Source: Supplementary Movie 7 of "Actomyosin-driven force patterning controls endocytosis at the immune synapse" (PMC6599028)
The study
The authors place primary mouse spleen B cells, whose B-cell receptor recognises hen egg lysozyme (HEL), on soft (about 500 Pa) polyacrylamide gels coated with antigen. They study forces, the actomyosin cytoskeleton and antigen uptake at the cell-gel contact.

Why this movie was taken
To follow actin and antigen together in one living cell. The cell expresses LifeAct-GFP (labels F-actin) and sits on a gel coated with HEL labelled with Alexa Fluor 555. HEL fluorescence is quenched while it is linked to the gel and is detected once it detaches. No drug treatment is mentioned. Three panels: left, cyan, most likely LifeAct-GFP; middle, magenta, most likely HEL; right, merge. The colours are not stated for this movie and are inferred from the figures. The clock runs from 00:00 to 02:30 (min:s), about 0.5 s per frame; whether 00:00 is first contact is not stated. The scale bar is unlabelled, probably 3 µm as in the matching figure.

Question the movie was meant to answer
Where and when do the actin and HEL signals appear at the cell-gel contact, and how, if at all, are they related in space and time?

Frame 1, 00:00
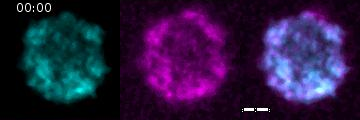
A mouse B cell is pressing against a soft gel that presents its antigen, HEL, and its B-cell receptors bind that antigen across the contact, the immune synapse. Receptor signalling normally remodels the cortex beneath the membrane: Arp2/3-nucleated branched actin pushes protrusions outward and can form small foci, while myosin II contracts the network. In other work, actin foci, together with formin-made filaments, support antigen extraction by B cells (PMC6917489); secreted proteases can also free antigen. LifeAct reports F-actin, and HEL brightens when it comes off the gel, so the movie tests whether detachment happens where and when actin assembles.

The cell is already spread and engaged, so 00:00 is probably not first contact. F-actin is concentrated in uneven patches around the periphery, strongest along one side, with short protrusions at the edge and a sparser network in the centre. Detached HEL already forms a broken peripheral ring around a dim centre, so extraction probably began earlier and has not gathered antigen centrally. Most actin-rich patches are also HEL-rich (correlation about 0.8 at the scale of single patches), although in places HEL extends along a rim with little actin. One frame cannot show which comes first, or whether force or proteolysis freed the HEL.

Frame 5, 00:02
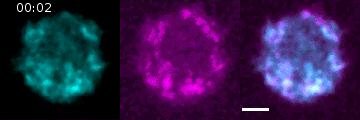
The cell keeps its contact area almost unchanged while the actin network inside it is remodelled within seconds, so this looks like a spread synapse with an active cortex rather than one still expanding. Along the most actin-rich margin, the brightest F-actin patch shifts sideways around the rim, and behind it a broad patch narrows into a prong pointing toward the sparse centre. On an adjacent flank, a small F-actin focus appears just inside the existing edge patch within about a second and persists. Local polymerisation and disassembly, probably Arp2/3-driven, would explain such changes; myosin-driven flow could also shift the patches.

Detached HEL stays in its peripheral ring and does not move inward. Its clumpier look now is not reliable evidence of clustering, because image compression alters its texture from frame to frame. At the new focus HEL brightens in the same place, in step with the actin or up to about a second behind it, and HEL was already present there. Actin assembly and detached antigen therefore share this spot, though gathering of antigen already freed would look the same as new release.

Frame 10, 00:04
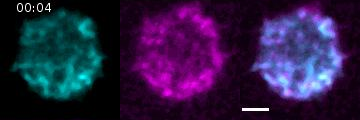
The cell holds its spread contact while its actin cortex keeps turning over patch by patch, building in some places as it thins in others. On the flank away from the most actin-rich margin, an F-actin streak that lay along the edge brightens and thickens into a compact, hooked patch over about two seconds. The patch across the cell fades over the same period, so this is local remodelling, probably balanced assembly and disassembly, rather than a cell-wide rise. The inward-pointing prong persists beside an actin-poor gap, and a short lateral protrusion sharpens, perhaps as filaments bundle or the neighbouring edge draws in.

Detached HEL stays mainly in the peripheral ring, and it brightens at the growing patch as the actin builds there, with no clear lag. HEL was already strong at this edge and its patch reaches slightly farther outward than the actin. Local pulling that frees antigen would produce this joint rise, but so would a cortex gathering antigen already freed. The centre's fuller HEL look fluctuates with image texture and does not demonstrate inward transport.

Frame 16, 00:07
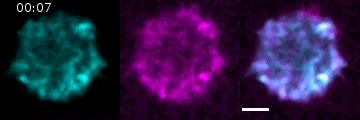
The B cell now has detached antigen concentrated at two of its most persistent actin foci. On the flank where F-actin built into a hooked patch, HEL has climbed along with the actin since about 00:02; both are still rising at 00:06 and at 00:07 HEL forms a compact spot largely overlapping the actin, with no resolvable lag. A second HEL spot stands out on the long-lived focus along the actin-rich margin, though it fluctuates more. Actin-driven force could be freeing antigen at both sites as the foci build, but already detached HEL gathered by the cortex would look similar.

Elsewhere the cortex keeps turning over: a small F-actin focus intensifies at the rim around 00:06 while the bright patch just inside it disperses, and the nearby lateral protrusion shortens into a broader patch. HEL-rich material remains mostly peripheral.

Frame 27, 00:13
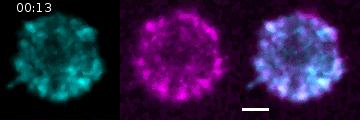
The B cell's contact has settled into separate actin- and antigen-rich foci around a centre that is now at its sparsest in actin. On the flank across from the hooked patch, an F-actin focus builds from about 00:08 and is compact by 00:12. Detached HEL brightens there over the same seconds, again without a readable lag. Local actin-driven pulling could be freeing antigen, but gathering of already detached HEL remains possible.

The older hooked patch dims by 00:13 as it slips along the rim, and HEL dims there too, remaining stretched along its outer side, so the tight overlap was transient. HEL also persists along an actin-poor stretch of rim, which shows that its signal is not simply a copy of the actin signal.

The inward actin prong shortens into a compact focus as the gap beside it partly fills, probably through filament turnover with some contraction. From about 00:09, the cell extends a thin, actin-containing protrusion beyond the opposite margin; it carries little detectable HEL, so actin-driven protrusion need not coincide with antigen release.

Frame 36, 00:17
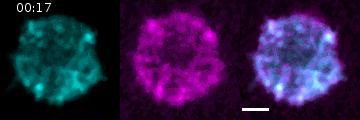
The B cell slides and sharpens an actin focus along its rim: what remained of the hooked patch shifts by roughly half a micrometre from about 00:15 and contracts into a bright, compact spot at 00:17. Detached HEL moves with it and changes from a streak along the rim into a spot, with little rise in its local contrast. That fits gathering by the cortex better than a burst of fresh release, though some release is not excluded.

An actin strand now runs from this focus along the edge of the sparse centre to the actin-rich side, as the margin outside it flattens and bends slightly inward. Myosin II tension between the two sites could explain both, though local loss of protrusion could also flatten the edge. On the actin-rich side, separate foci loosen into a mesh around a small gap, while on the flank near the thin protrusion another focus condenses from about 00:15 and becomes one of the brightest in the cell, in an area already rich in HEL.

At the focus across the cell, F-actin dims slightly while HEL stays bright, so antigen need not fall in step with actin. The thin protrusion fades, probably by retraction.

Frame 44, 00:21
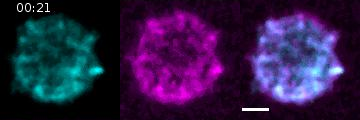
The B cell draws its margin inward between two actin-rich anchor points, and F-actin condenses at one of them. The rim focus that sharpened at 00:17 dims within about two seconds and its strand breaks into patches, ending as a branched band around the edge of the sparse centre. The adjacent margin meanwhile becomes clearly concave. This supports the earlier idea of tension between the two sites, probably from myosin II, although the patchy actin argues against a single stable cable.

At the pointed corner on the actin-rich side, F-actin gathers from about 00:20 and becomes a compact, very bright spike by 00:21. The tip does not advance, and even draws back slightly, so bundling or contraction fits better than protrusive growth, though local polymerisation may contribute. The gap beside it narrows.

Detached HEL concentrates at this corner within about a frame of the actin rise. HEL was already present there, so new force-driven release and gathering of freed antigen both remain possible. At the fading focus, HEL also dims but remains detectable.

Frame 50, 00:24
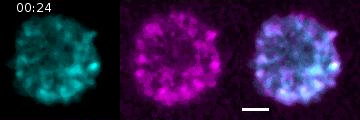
The B cell pulls its actin-rich corner back toward the contact, and detached HEL stays with it. The F-actin spike shortens and rounds into a compact focus from about 00:22, then shifts by roughly half a micrometre, mostly along the rim toward the formerly concave margin. This supports contraction over protrusive growth, probably through myosin II, although tip disassembly with retraction would look similar. The HEL spot moves alongside within frame resolution, as if the cortex carries antigen already freed. Fresh release under the moving focus, with loss of the signal behind it, could give the same picture.

Between the two anchor points, F-actin fills in behind the concave margin, which straightens as the corner retracts and the edge bulges slightly; the inward bend was therefore brief. At the other anchor, HEL stays bright at a tip where actin has thinned.

Across the cell, small actin foci appear by about 00:23, closely matched by HEL spots with no readable lag. The centre remains poor in antigen.

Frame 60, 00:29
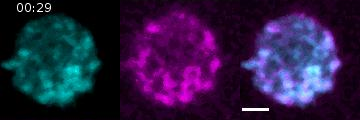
The B cell extends a new protrusion on the margin opposite the actin-rich corner, while its brightest older focus disassembles. A faint stub at 00:24 lengthens from about 00:25 into a finger roughly a micrometre long that is thicker and more actin-rich by 00:29, probably through polymerisation at its tip. HEL along it is still weak but has been brightening since about 00:27, trailing the actin slightly. Just beside the base, an actin focus overlapping HEL is compact at 00:27, then broadens and shifts slightly inward; by 00:29, HEL lies more to its outer side, so the overlap loosens within about two seconds.

At the actin-rich corner, the focus loses more than half of its F-actin from about 00:26, and its inward retraction stops. HEL dims over the same seconds but by a smaller fraction, so it remains visible at the tip. The other anchor's point merges into a rounded margin, consistent with relaxed local tension. Elsewhere, an HEL patch also outlasts its fading actin. Freed antigen can thus linger after an actin focus weakens, though it still does not collect centrally.

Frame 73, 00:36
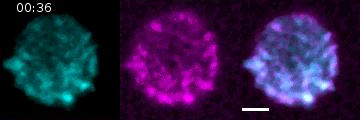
The B cell fills its new protrusion with detached antigen about as fast as it builds actin there. HEL brightens along the whole finger by 00:31, reaching half of its rise only about a second after the actin, so the earlier shortage of HEL was a brief lag. The finger then thickens into an actin-rich wedge by about 00:34 while its tip stays close to its farthest reach, and HEL keeps rising with the actin. Pulling on newly bound gel could free antigen in the finger, but spread of freed HEL from its base would look similar.

On the actin-rich side, the broad inner F-actin patch disperses while two compact foci form at the rim, one from about 00:33 and the other from about 00:34. The margin between them stays indented, consistent with local contraction, probably through myosin II. Both foci overlap HEL, which was already nearby and peaks with the actin, so no fixed actin-first order appears. The centre remains relatively antigen-poor.

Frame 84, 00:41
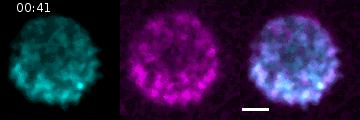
The B cell withdraws the protrusion it had built, and its actin and freed antigen are left together along the rim. The wedge stays pointed until about 00:39, then blunts within roughly a second, and by 00:41 a short band rich in both F-actin and HEL lines a rounded margin. HEL was already in the wedge and at its base, and does not brighten there, so the patch fits gathering during retraction better than a new release. Beside the base, a thin actin strand sharpens toward the sparse centre around 00:39 and dissolves by 00:41, perhaps a briefly bundled or tensed cable. HEL shows only partial overlap with it.

The two actin-rich foci diverge. One loosens into patches as a thin protrusion appears outside it at about 00:39, then shortens. The other brightens a little and shifts slightly inward, and an HEL spot sits on it and strengthens modestly as well, so detached antigen stays with this long-lived focus. The centre stays antigen-poor.

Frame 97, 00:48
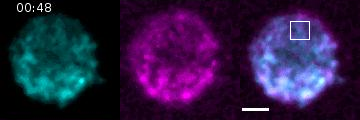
The B cell again draws a stretch of its actin-rich margin taut between two protruding points. The compact focus noted at 00:41 survives the whole interval, outlasting most earlier foci, and by 00:47 it lengthens along a margin that has straightened beside it. Myosin II tension aligning filaments there would fit, though local turnover could look similar. At one end a thin protrusion lengthens from about 00:45 and carries little detectable HEL. At the other, F-actin builds into a broad patch behind a short point, and detached HEL is strong there by 00:48. HEL was already present, so gathering and new release remain indistinguishable.

Across the cell, the band left by the withdrawn wedge loses both signals within a few seconds, so freed antigen does not always outlast its actin. It may disperse or leave the imaged plane; uptake is not shown. An actin focus forms just inside this rim at about 00:44, and a weaker HEL spot rises on it within about a second.

The authors' box, added at 00:46, marks an actin-poor region with no distinct focus yet.

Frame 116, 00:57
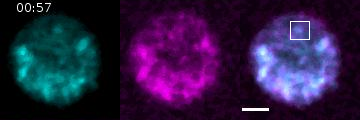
The B cell builds a small, isolated actin focus inside the boxed, previously actin-poor region, and detached antigen appears on it. F-actin is faint there at about 00:49, forms a distinct spot by 00:51, sharpens by 00:53 and is brightest at 00:56, then looks softer at 00:57. Its speed and size fit local, probably Arp2/3-driven nucleation better than a piece carried in from the rim, since no patch is seen travelling there. HEL brightens at the same spot during 00:48–00:51, together with the actin, and then recurs on it, clearest at about 00:51, 00:54 and 00:56. Its signal is weak and flickers from frame to frame. Because little HEL lay here before, local release at the focus is a good reading, although any actin lead is too short to resolve.

Meanwhile the long-lived rim focus disperses after 00:49. The adjacent protrusion shortens into a wedge that contains HEL by 00:53, then nearly disappears, leaving a rounder margin, as if local tension had relaxed.

F-actin condenses instead on both flanks, into two strong foci on one and one on the other by 00:57. HEL concentrates in both areas and is already visible there by 00:51–00:53, before actin peaks, so gathering of freed antigen remains possible.

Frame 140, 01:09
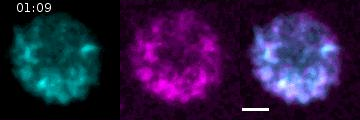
The B cell dismantles its isolated boxed focus, and the antigen freed there outlives the actin peak by only a few seconds. The F-actin spot dims from 00:57 and spreads into a diffuse patch, while detached HEL, already on the focus, broadens into a short bright streak at 00:59–01:00 that joins a neighbouring HEL spot. The streak is gone by about 01:01, leaving weak HEL over the remaining actin. Release at the focus, probably by pulling on receptor-bound antigen, fits this small build-up and loss, but HEL spreading from the neighbouring spot, or freed by proteases, is not excluded, and its end could reflect dispersal or uptake.

On the rim, the timing varies. One flank focus loses roughly 40% of its actin contrast after about 01:01, while a rounded HEL spot fades less and remains. Nearby, F-actin condenses sharply by 01:07 in an already HEL-rich area, so gathering stays possible there. Across the cell, a long-lived focus stretches toward the margin into a pointed streak by 01:09, with HEL concentrated nearby, consistent with filament alignment under tension or outward polymerisation. The centre stays antigen-poor.

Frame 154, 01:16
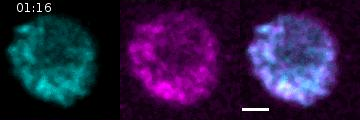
The B cell shifts its protrusive activity to the flank opposite the pointed streak, while that streak collapses. On this flank, beyond the rounded HEL spot, F-actin condenses in an existing point from about 01:12 into a compact focus, then turns and lengthens along the rim by 01:15–01:16 as a notch opens beside it. Local polymerisation with bundling or myosin II tension could produce this. Detached HEL brightens on this focus in step with its actin, both peaking at about 01:15 before easing together, and more HEL lies at its inner end, where it was already visible at 01:09. Release at the tip and supply from that neighbouring antigen are both possible.

Along the same flank, a blunter bulge advances from about 01:11, and HEL brightens in it over the same seconds, so these two protrusions acquire antigen as they build actin.

Across the cell, the streak shortens and dims by 01:13 and its margin rounds off, fitting retraction and relaxed tension; HEL remains along that rim. The sharp focus of 01:07 also loosens into patches while HEL stays strong, again outlasting condensed actin.

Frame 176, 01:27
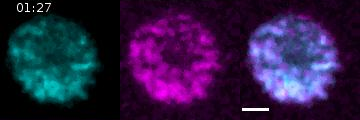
The B cell builds a new radial actin structure on the flank across from the notch, while its earlier protrusions are absorbed into a rounder margin. A small F-actin focus appears just inside that rim at about 01:22, lengthens into a sharp streak by 01:24 and reaches slightly past the edge, remaining prominent at 01:27. Growth from a focus fits local polymerisation and bundling, although tension could help align filaments. Detached HEL is already patchy there and forms a finger beside and partly over the streak by 01:25–01:27, one to two seconds after the actin in its outer part. Actin probably sharpens first, but gathering is as likely as release.

At the notch, the actin tip divides by 01:20 and dims as the margin fills out, and HEL at the tip fades with it. HEL stays concentrated on the inner part, where it outlasts the bright actin. Next to the most antigen-rich margin, an actin-containing, HEL-poor point disappears between 01:24 and 01:25, probably by retraction. The centre remains antigen-poor.

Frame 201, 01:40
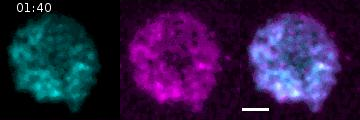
The B cell collapses its radial actin streak into a compact focus while building a new protrusion on the actin-rich side. The streak persists until about 01:34, then shortens toward its inner end and becomes a rounded focus by 01:38–01:40. Contraction, probably through myosin II, or disassembly of the outer part would fit. The HEL finger condenses with it: at 01:38 HEL lies slightly outside the actin, and by 01:40 a bright spot largely overlaps it. HEL was already there, so gathering is the simpler reading, though pulling could free more.

The broad patch at the actin-rich margin also resolves into a compact focus by 01:36 that persists to about 01:40. HEL sharpens on that focus over the same seconds, within a wider stretch of antigen that continues beside it.

Next to this patch, a small stub becomes a clear wedge by 01:40, probably through polymerisation. HEL rises in it as early as the actin does, being evident by about 01:36, in contrast to the finger of 00:29, where actin was slightly ahead. An actin-poor cleft opens between patch and wedge, suggesting the cortex is separating into two domains.

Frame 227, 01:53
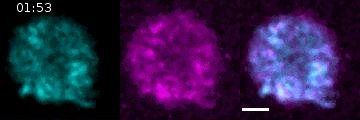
The B cell drives its new wedge out into a thin finger and then swings it sideways. The wedge narrows by 01:44, stays extended to 01:48, then tilts until it lies almost along the margin at 01:53. Actin polymerisation and bundling probably built it; uneven cortical tension or a shifting base could swing it. HEL enters the finger but is weaker toward the actin-rich tip. The cleft beside its base largely fills, so the two-domain separation suggested at 01:40 did not last.

The focus left by the collapsed streak broadens from about 01:46 and spreads into a chain of actin patches along the flank, while HEL does not rise with it, so added actin does not bring proportional antigen signal. Beyond the old broad patch, F-actin condenses at a corner by about 01:48 and persists, and HEL brightens there alongside it. Within that patch, HEL remains strong although one actin focus there fades by 01:44. Conversely, an HEL spot farther along the flank is distinct by 01:53 without a matching actin peak.

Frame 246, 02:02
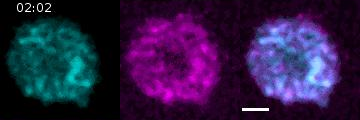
The B cell consolidates the actin chain on its flank into one continuous bent band while it withdraws the neighbouring finger. The patches join from about 01:56, and by 01:59–02:02 they form a hooked F-actin band bordering the sparse centre, probably through local polymerisation with myosin II helping to draw filaments together. Detached HEL makes a distinct spot at the band's inner end by 01:59, but HEL was already bright there at 01:54, so gathering remains as likely as release. By 02:02 HEL is spread more evenly while the actin stays strong.

The finger shortens into a blunt wedge, and the margin beside it becomes concave by about 01:58, consistent with renewed local tension. Beyond that margin, the broad actin patch breaks into small foci and the corner focus fades, while HEL persists along the rim. Across the cell, separate actin foci align into a short streak by 02:02, only partly matched by HEL. The centre remains antigen-poor; its sharper darkness partly reflects compression.

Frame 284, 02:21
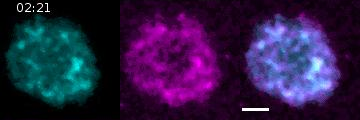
The B cell breaks its bent actin band apart but keeps the inner segment as one of its longer-lived actin structures. The outer arm separates by 02:05 as a focus near the rim and fades by 02:09, leaving a short, straight rod beside the sparse centre. The rod resolves into two linked foci by 02:15, and by 02:21 its outer one is brightest. Local disassembly with continued polymerisation would explain this, with myosin II perhaps straightening the rod.

Detached HEL stays concentrated near that outer end throughout, so actin and antigen remain associated here for many seconds, with no readable lag. Near the rim, an actin focus reforms by 02:18 and a distinct HEL spot overlaps its outer side at 02:21. This hints at actin first, but HEL was already nearby.

The blunt wedge is absorbed and the concave margin fills out by about 02:09, consistent with relaxed tension. Across the cell, the short actin streak breaks into separate foci. The centre remains antigen-poor.

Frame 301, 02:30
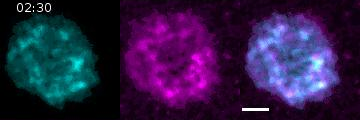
The B cell ends the movie with a patchy synapse that still has an antigen-poor centre. The rod beside the sparse centre loses its second focus: F-actin there becomes diffuse by 02:24, and HEL at that place dims with it. The rod's bright focus persists; by 02:30 HEL is strongest at its edge, so their overlap loosens.

The re-formed rim focus condenses with HEL by 02:23, without a readable lag, and stays. A short HEL-poor point appears outside it by about 02:26, probably by local polymerisation. Farther along the rim, an HEL spot persists without an equal actin peak, while across the cell actin foci align into a streak by 02:30.

Over the whole movie, actin and freed antigen share the same foci more often than not and brighten together within the half-second between frames; at a few protrusions actin leads by one or two seconds. The stretch of contact richest in actin has shifted part of the way around the cell, and the richest HEL has shifted with it, while some actin has spread inward from the rim. Antigen never visibly collects centrally, and neither signal shows net inward flow. This movie alone cannot separate force from proteolysis.

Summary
The B cell binds HEL on the soft gel through its B-cell receptors and continually rebuilds the actin cortex behind that contact. Receptor signalling normally drives Arp2/3-dependent actin assembly and myosin II contraction, which can pull on bound antigen; neither protein is labelled here. At 00:00 the cell is already spread, with F-actin and detached HEL in a patchy peripheral zone. Actin foci then form and disperse, typically within several seconds (median about 6.5 s among those lasting at least 2–3 s). At 00:17 a rim focus slides and sharpens with its HEL; by 00:24 an actin-rich corner retracts with HEL alongside it. Protrusions extend and withdraw, notably at 00:24–00:41 and 01:36–02:09, and margins between protruding points bend inward then relax, probably through changing tension. An isolated focus forms at 00:51 with HEL on it, and both are largely gone soon after 01:01. A radial actin streak (01:22–01:40) collapses with HEL, and a bent band (01:59–02:02) breaks into a rod. The part of the contact richest in actin shifts partly around the rim, with HEL following. At 02:30 the synapse remains patchy, its centre still antigen-poor.

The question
Largely answered for this cell. F-actin and detached HEL share the peripheral contact from 00:00 and mostly share the same foci: about 70% of actin foci have an HEL spot within roughly 0.3 µm (taking the bar as 3 µm), against about 17% when frames from other times are compared. They also brighten and fade together, with no lag resolvable at half a second in any part of the movie. In the boxed region HEL appears with the actin focus at about 00:51, flickers, and outlasts the actin peak of 00:56 by a few seconds, to about 01:00; actin does not precede it by many seconds. At some protrusions actin leads by one to two seconds (00:28, 01:24). Exceptions exist: HEL along actin-poor rim, HEL-poor thin protrusions, and HEL remaining as actin dims (01:03). The match fits antigen release at actin foci, as in other work where Arp2/3-made foci associate with antigen clusters during uptake (PMC6917489). But gathering of freed HEL, or closer membrane–gel contact, could also align the signals, and one unperturbed cell cannot prove causation or exclude proteolysis.

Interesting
1. HEL moves with the retracting corner by 00:24, over about half a micrometre. The cortex may carry antigen through its receptors, so a bright spot need not mark its release site; release under a moving focus is the alternative. The joint movement is clear, the coupling uncertain. Track single receptors and HEL with actin, with and without myosin II inhibition.

2. The finger at 00:29 gains actin about a second before HEL, and HEL fills it by 00:31; the later wedge gains both together. Protrusions may bind and pull on fresh gel almost as soon as they form. The short delay rests on few events and the function is speculative. Combine traction-force imaging with receptor labelling and Arp2/3 inhibition.

3. Neither actin nor HEL shows net inward flow, although foci turn over constantly. Synapses with integrin ligand can instead form concentric myosin arcs that flow inward (PMC9142150). On this soft gel the cell may work through scattered local foci rather than central transport. The absence of flow is well supported here; the reason is a guess. Compare gels of different stiffness, with and without integrin ligand.

